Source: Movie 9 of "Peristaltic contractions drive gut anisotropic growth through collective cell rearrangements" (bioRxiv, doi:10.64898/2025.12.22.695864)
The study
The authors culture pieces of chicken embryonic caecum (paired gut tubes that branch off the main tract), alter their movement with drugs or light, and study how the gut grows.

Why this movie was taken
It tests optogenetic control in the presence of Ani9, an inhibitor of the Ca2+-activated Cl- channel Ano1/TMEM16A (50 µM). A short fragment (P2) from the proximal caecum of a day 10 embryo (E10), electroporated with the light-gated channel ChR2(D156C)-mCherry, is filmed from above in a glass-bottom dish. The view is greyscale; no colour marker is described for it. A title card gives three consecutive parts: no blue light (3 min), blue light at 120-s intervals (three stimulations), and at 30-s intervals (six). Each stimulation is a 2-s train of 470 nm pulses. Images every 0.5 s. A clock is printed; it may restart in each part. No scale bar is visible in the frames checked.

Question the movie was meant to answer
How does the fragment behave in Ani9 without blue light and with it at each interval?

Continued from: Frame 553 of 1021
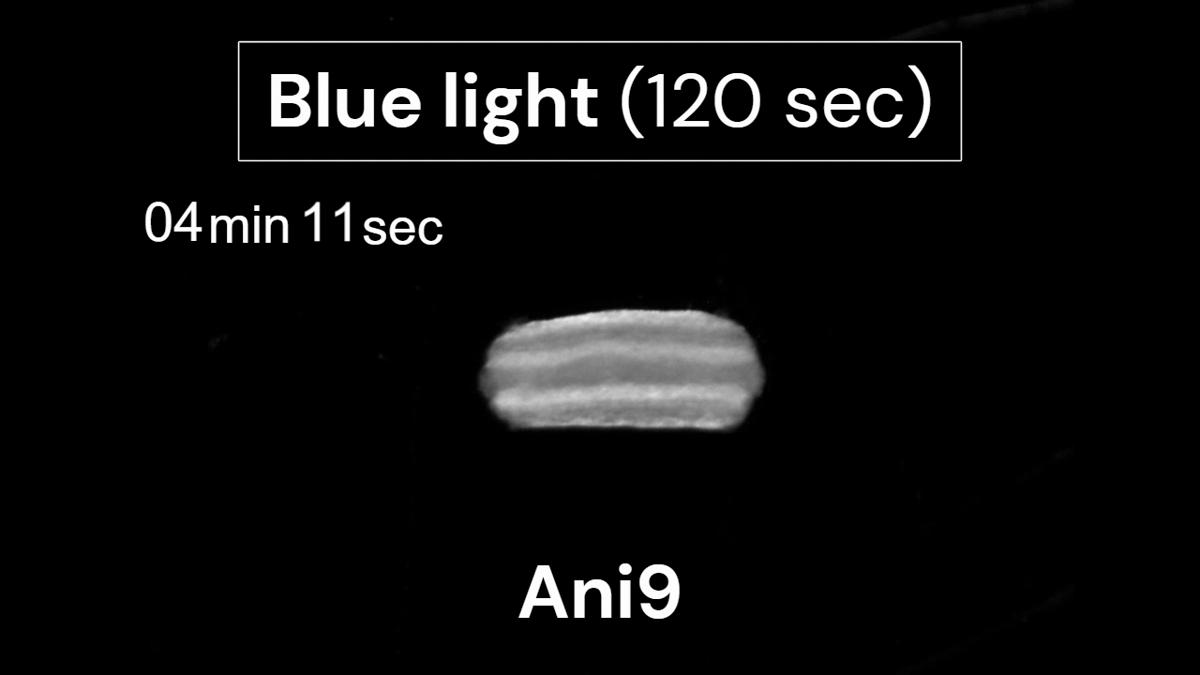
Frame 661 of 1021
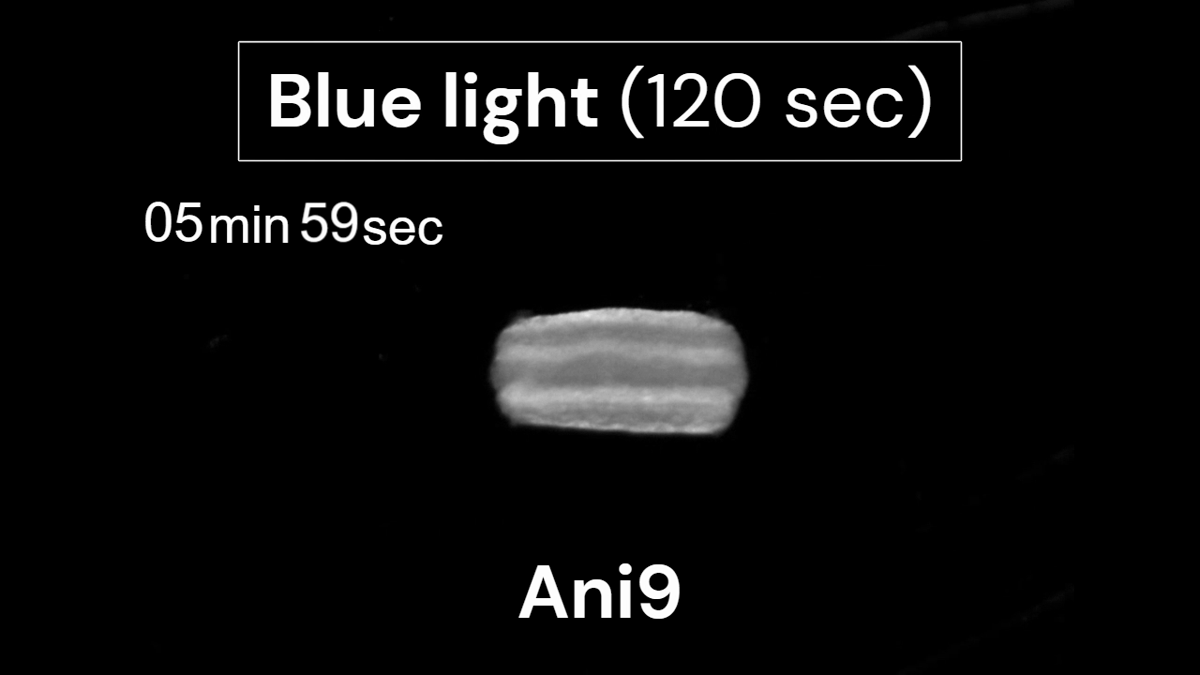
The circular muscle relaxes fully after the third contraction, so the clocked 120-s part ends with three light trains, three contractions and no spontaneous squeeze in between, followed every 2 s. The recovery matches the earlier two. About 60% of the remaining extension is gone by 4 min 29 s and about 80% by 4 min 47 s, then the fragment shortens only about 2% more up to 5 min 59 s. Its girth widens by about 3-4% over the whole recovery. Tone is therefore not building up from one train to the next.

In other cells, D156C channels close with a time constant of about 76 s (cited in PMC10245550), so some depolarizing current probably outlasts the contraction here. If so, the muscle relaxes despite it, either because its Ca2+ channels inactivate or because Ca2+-activated K+ channels pull the voltage back. Neither is tested here. Lingering current has not restarted a rhythm either, which fits light supplying a single trigger where Ano1 is blocked.

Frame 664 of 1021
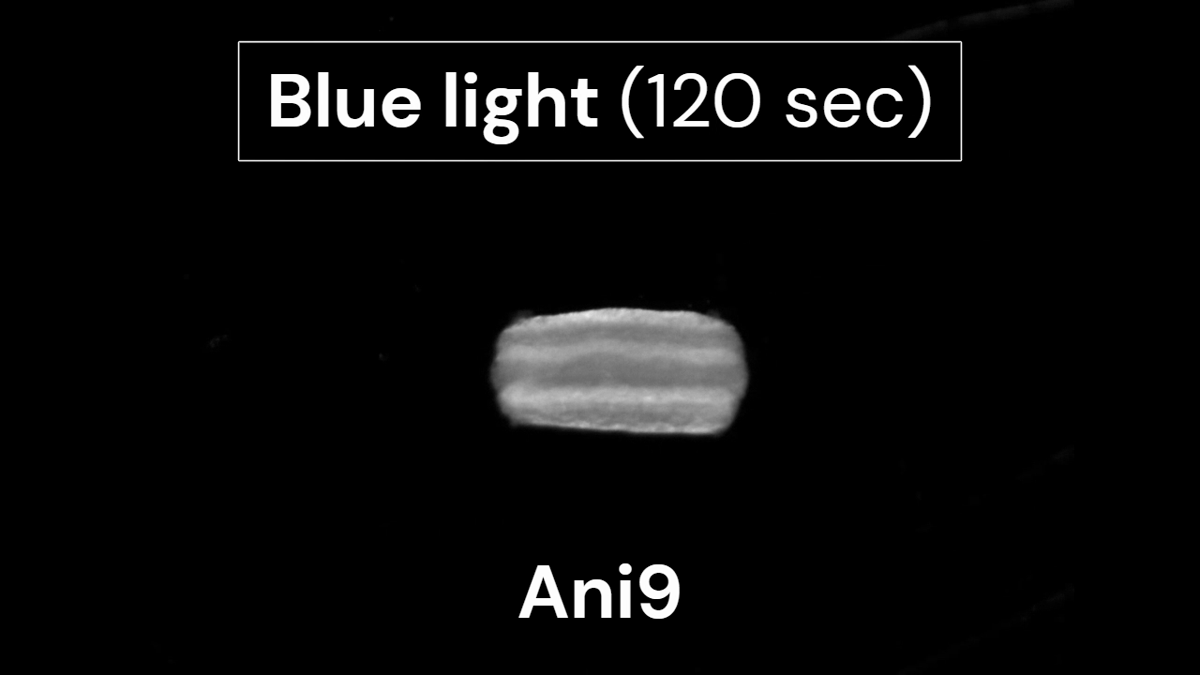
The caecal wall stays relaxed just after 6 min, with the same length, girth and inner bands as at 5 min 59 s and no new squeeze. The clock is now hidden, but recording continues: the tissue grain keeps changing from moment to moment. At the unchanged pace this is about 2-3 s past the time a fourth train would have come, and the stated protocol delivers only three. The earlier trains lengthened the fragment within 1-2 s, so stillness here shows that the muscle does not repeat the 120-s beat when the light is left out.

The circular muscle should therefore meet the 30-s pacing from a wide, short resting shape. That shape is the useful reference for telling whether residual tone builds up when trains come closer together.

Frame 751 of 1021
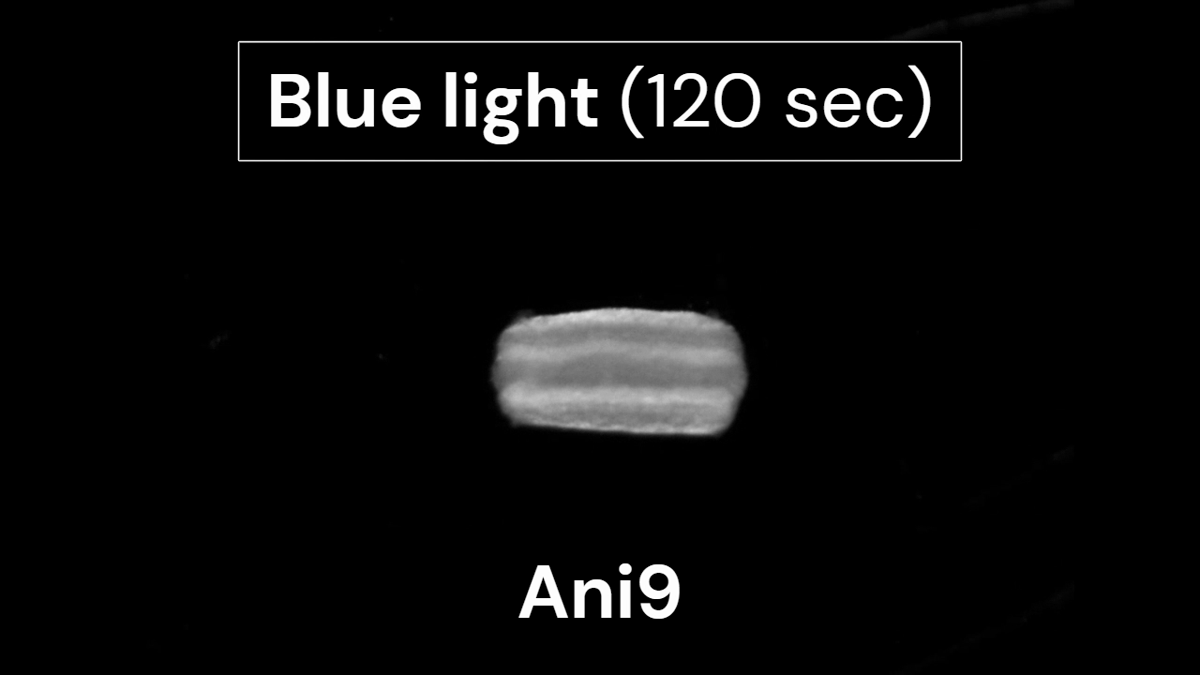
The caecal wall makes no contraction across this stretch, which at the unchanged pace is almost another minute and a half without light. It is not frozen: the fragment goes on creeping shorter by about half a percent, continuing the slow tail of its relaxation, and no squeeze or twitch interrupts it at any 2-s step. The slow creep probably reflects viscoelastic recoil or the last fading of tone as D156C current and cytosolic Ca2+ decline.

This is a within-fragment control. After three evenly spaced squeezes the muscle is left unlit past the time of a fourth, and it neither keeps the 120-s rhythm nor starts one of its own. That strengthens the case that each earlier contraction was driven by its own train and that pacing did not entrain or revive a pacemaker in Ani9. How well the muscle recovers when trains come only 30 s apart is still untested.

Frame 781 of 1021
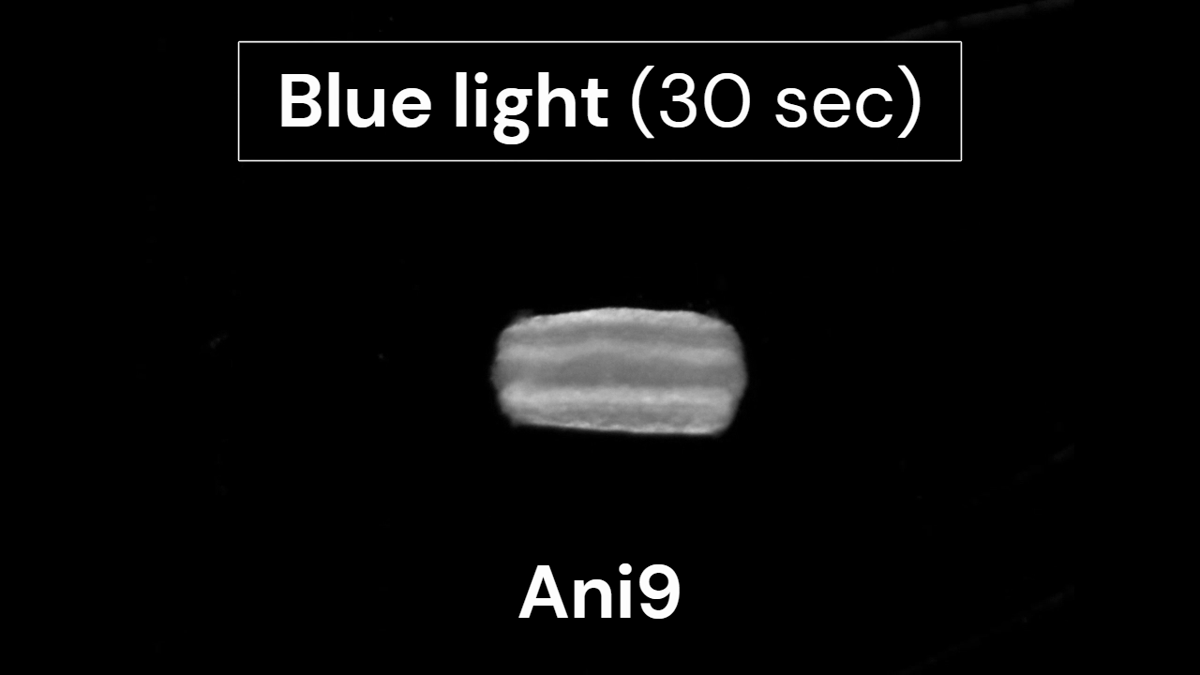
The caecal wall reaches the start of the 30-s part at rest, after about two minutes of further recording without light, roughly four minutes since its third train. Its girth and nearly straight inner bands match the relaxed shape seen at 5 min 59 s, and its length is about 1% shorter, within about 1% of the length before any light. The earlier contractions have therefore left almost no residual tone or lasting change of shape, and the first closely spaced train should act on a fully recovered wall.

The label has changed to 30 s and the clock has not restarted, but no squeeze occurs, which fits a muscle waiting for a trigger rather than one failing to respond, because no train has yet been given.

The test now is whether each train still adds a distinct contraction. If Ca2+ removal and recoil are too slow, the fragment should stay partly elongated between trains. If Ca2+ channels stay inactivated under lingering D156C current, later squeezes should instead shrink or drop out.

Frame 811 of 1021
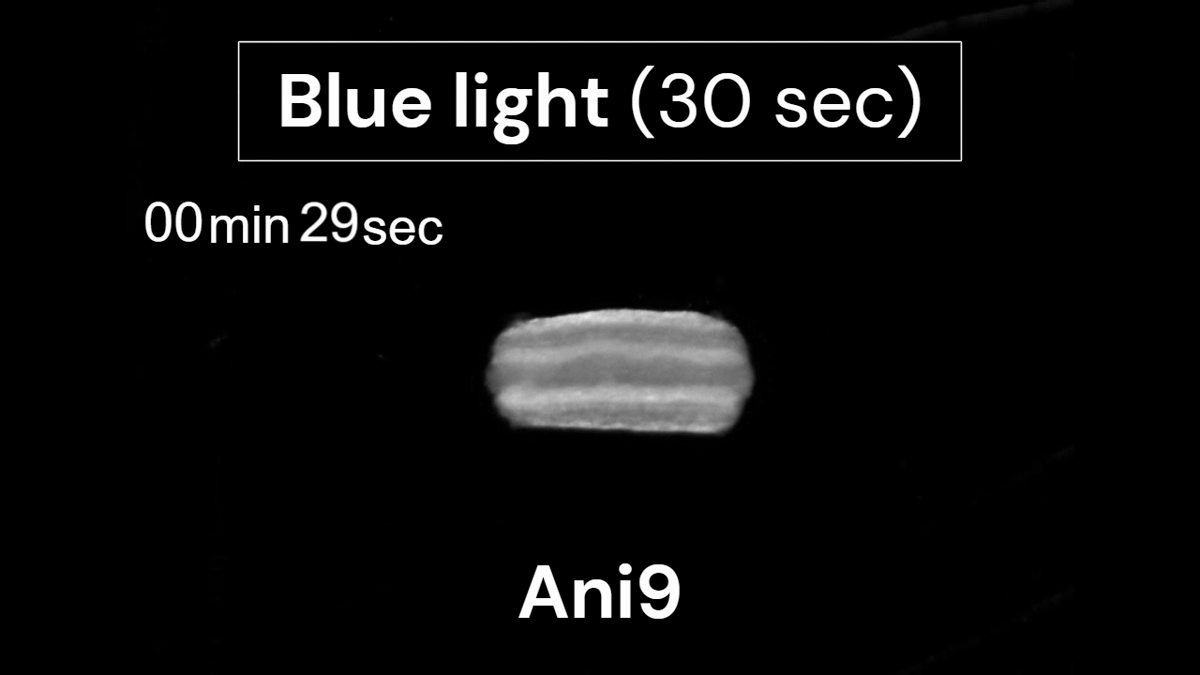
The circular muscle answers the first train of the 30-s part with one contraction, then runs out of time to relax fully. By 3 s the fragment is about a sixth longer than at rest and 8% narrower, with the inner layers bulging from both cut ends. It then shortens steadily, to about 9% beyond resting length at 15 s and 6% at 23 s. At 29 s it is still about 5% longer, with no second squeeze in between.

The response matches those at 120 s in size and course, as expected, since this train followed a rest and does not yet test faster pacing. It does show that excitability and contractility have survived the earlier trains.

The residual stretch bears out the earlier expectation that the next train would reach an incompletely relaxed wall. Slow recoil, lingering Ca2+ or continuing D156C current could each leave it. The second train will show whether this remainder adds to the next squeeze or comes with a weaker one.

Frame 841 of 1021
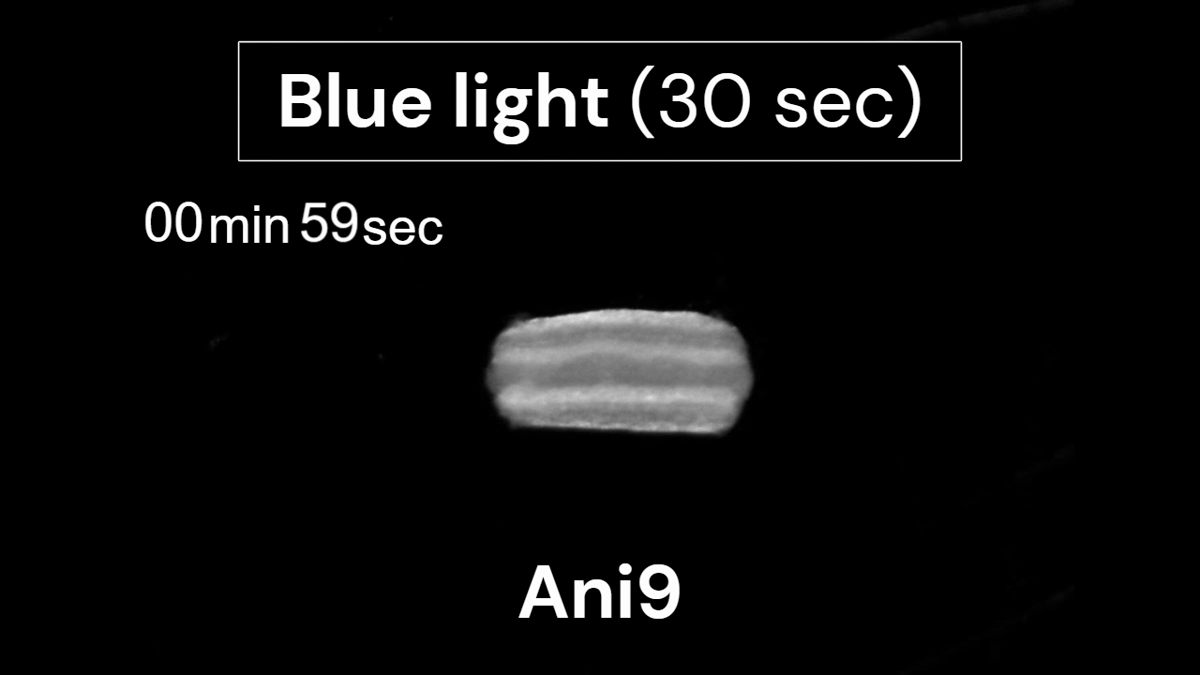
The circular muscle contracts again after only 30 s, so even an incompletely relaxed wall in Ani9 can answer a second closely spaced light train, but with a smaller stroke. The fragment peaks at 33 s, about 9% longer and 5% narrower than at 29 s, against a lengthening of about a sixth after the first train. It then shortens to its 29-s length by 59 s, fast at first and slower later, with no extra squeeze.

The earlier remainder does not add to this response. The peak is about 14% beyond full rest, slightly below the previous peak, although the squeeze started from a longer wall. A mechanical limit on how far the tube can stretch could contribute, but incomplete recovery of Ca2+ channels, Ca2+ stores or ChR2 current would trim the stroke too.

A near-total block by lingering D156C current is now unlikely at this interval. Because the wall ends no longer than it began, residual tone is not building so far; four more trains will test for fatigue.

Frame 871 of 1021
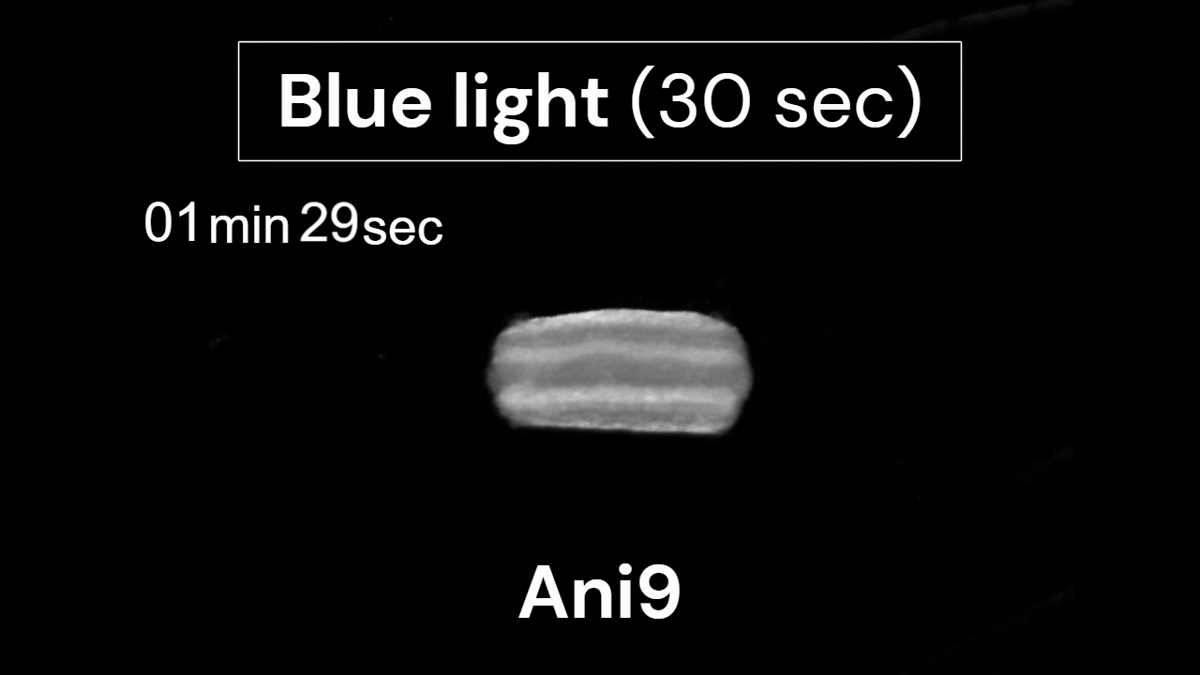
The circular muscle contracts a third time at 30-s pacing, so every closely spaced train so far has produced one squeeze in Ani9. By 1 min 03 s the fragment is about 7% longer and 4% narrower than at 59 s, a smaller stroke than the 9% of the second train. It has lost about half of that gain by 1 min 09 s, then settles to slightly below its 59-s length by 1 min 29 s, without an extra squeeze.

The wall also stays extended for less time than after a long rest: about 15 s after this train it is roughly 6% beyond full rest, against 9% after the first. Probably less Ca2+ enters or is released per train, through partly inactivated Ca2+ channels, incompletely refilled stores or a smaller ChR2 current; movement cannot tell these apart.

The wall again ends no longer than it began, so residual stretch has levelled off at about 4%. Each cycle's relaxation now balances its contraction, arguing against fusion into sustained tone at this interval.

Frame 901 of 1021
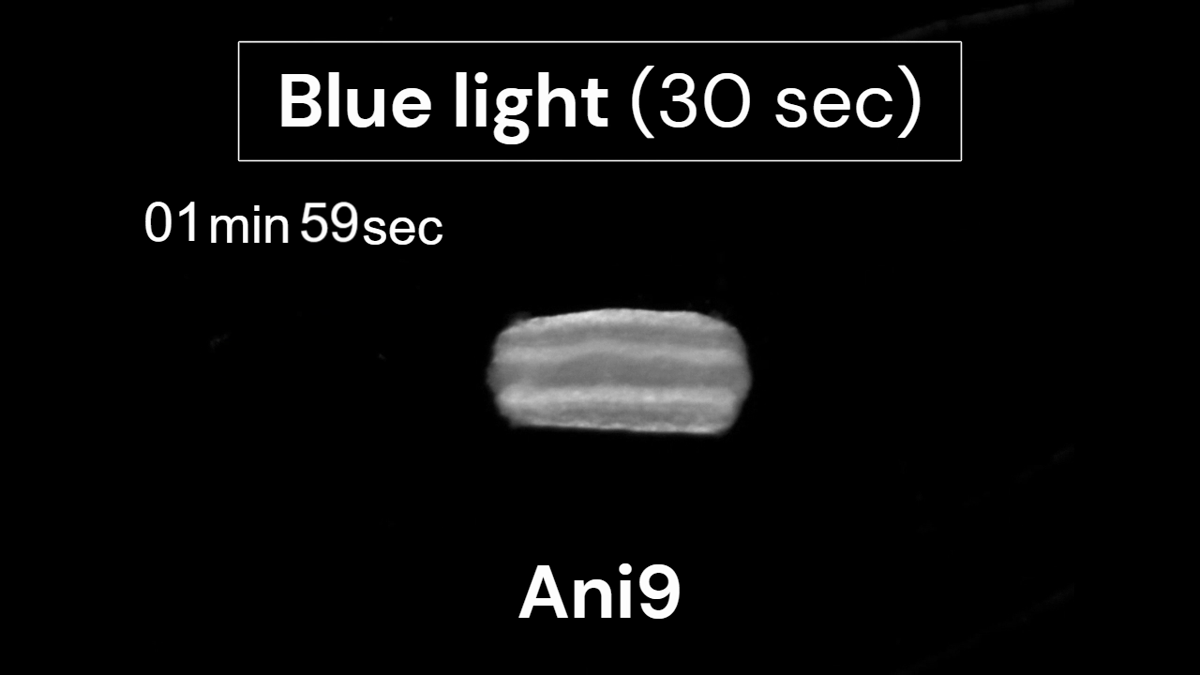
The circular muscle contracts a fourth time at 30-s pacing, again once per light train, but the squeeze is weaker. It peaks at 1 min 33 s, about 6% longer than at 1 min 29 s, against about 7% after the third train and 9% after the second. About half of that gain is gone by 1 min 39 s and most by 1 min 43 s, and no extra squeeze follows up to 1 min 59 s.

Each train probably delivers a smaller or briefer Ca2+ rise, as expected if Ca2+ channels or ChR2 recover only partly in 30 s, although fatigue of the contractile machinery would look similar. Ani9 need not be the cause.

The wall ends at its starting length or marginally shorter, so the residual stretch is still not accumulating. Relaxation keeps pace, and light still sets the rhythm.

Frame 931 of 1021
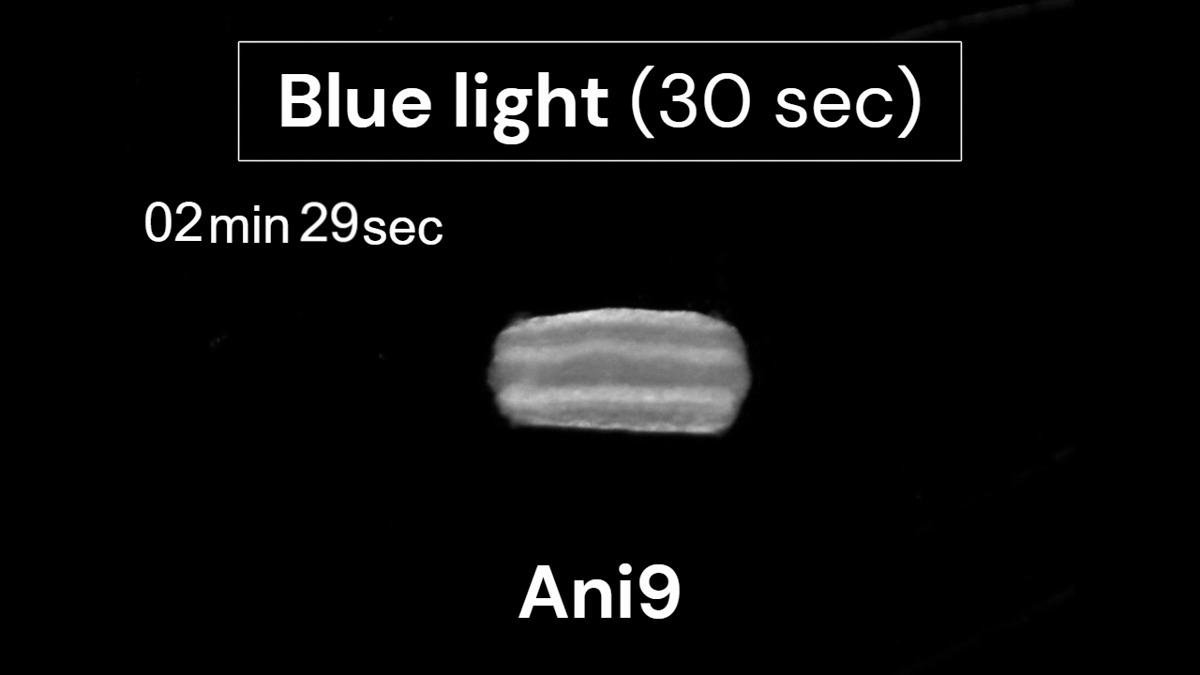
The circular muscle contracts a fifth time at 30-s pacing, still once per light train, but with a clearly smaller squeeze. At 2 min 03 s the fragment is about 5% longer than at 1 min 59 s, against about 7% at the same delay after the third train. Over half of that gain is gone by 2 min 09 s, and the wall is back to its starting length by about 2 min 19 s, with no extra squeeze up to 2 min 29 s.

The decline is now steady from train to train at matched delays, so it is a real weakening. The extension reaches only about 9% beyond full rest, well short of the 17% the tube can manage, so a mechanical limit on stretch cannot explain the smaller stroke. Partial recovery of ChR2 current, Ca2+ channels or Ca2+ stores remains the likely cause; movement cannot separate these from contractile fatigue.

Residual stretch is not growing, so the muscle appears to weaken rather than lock into tone. No contraction has been dropped so far.

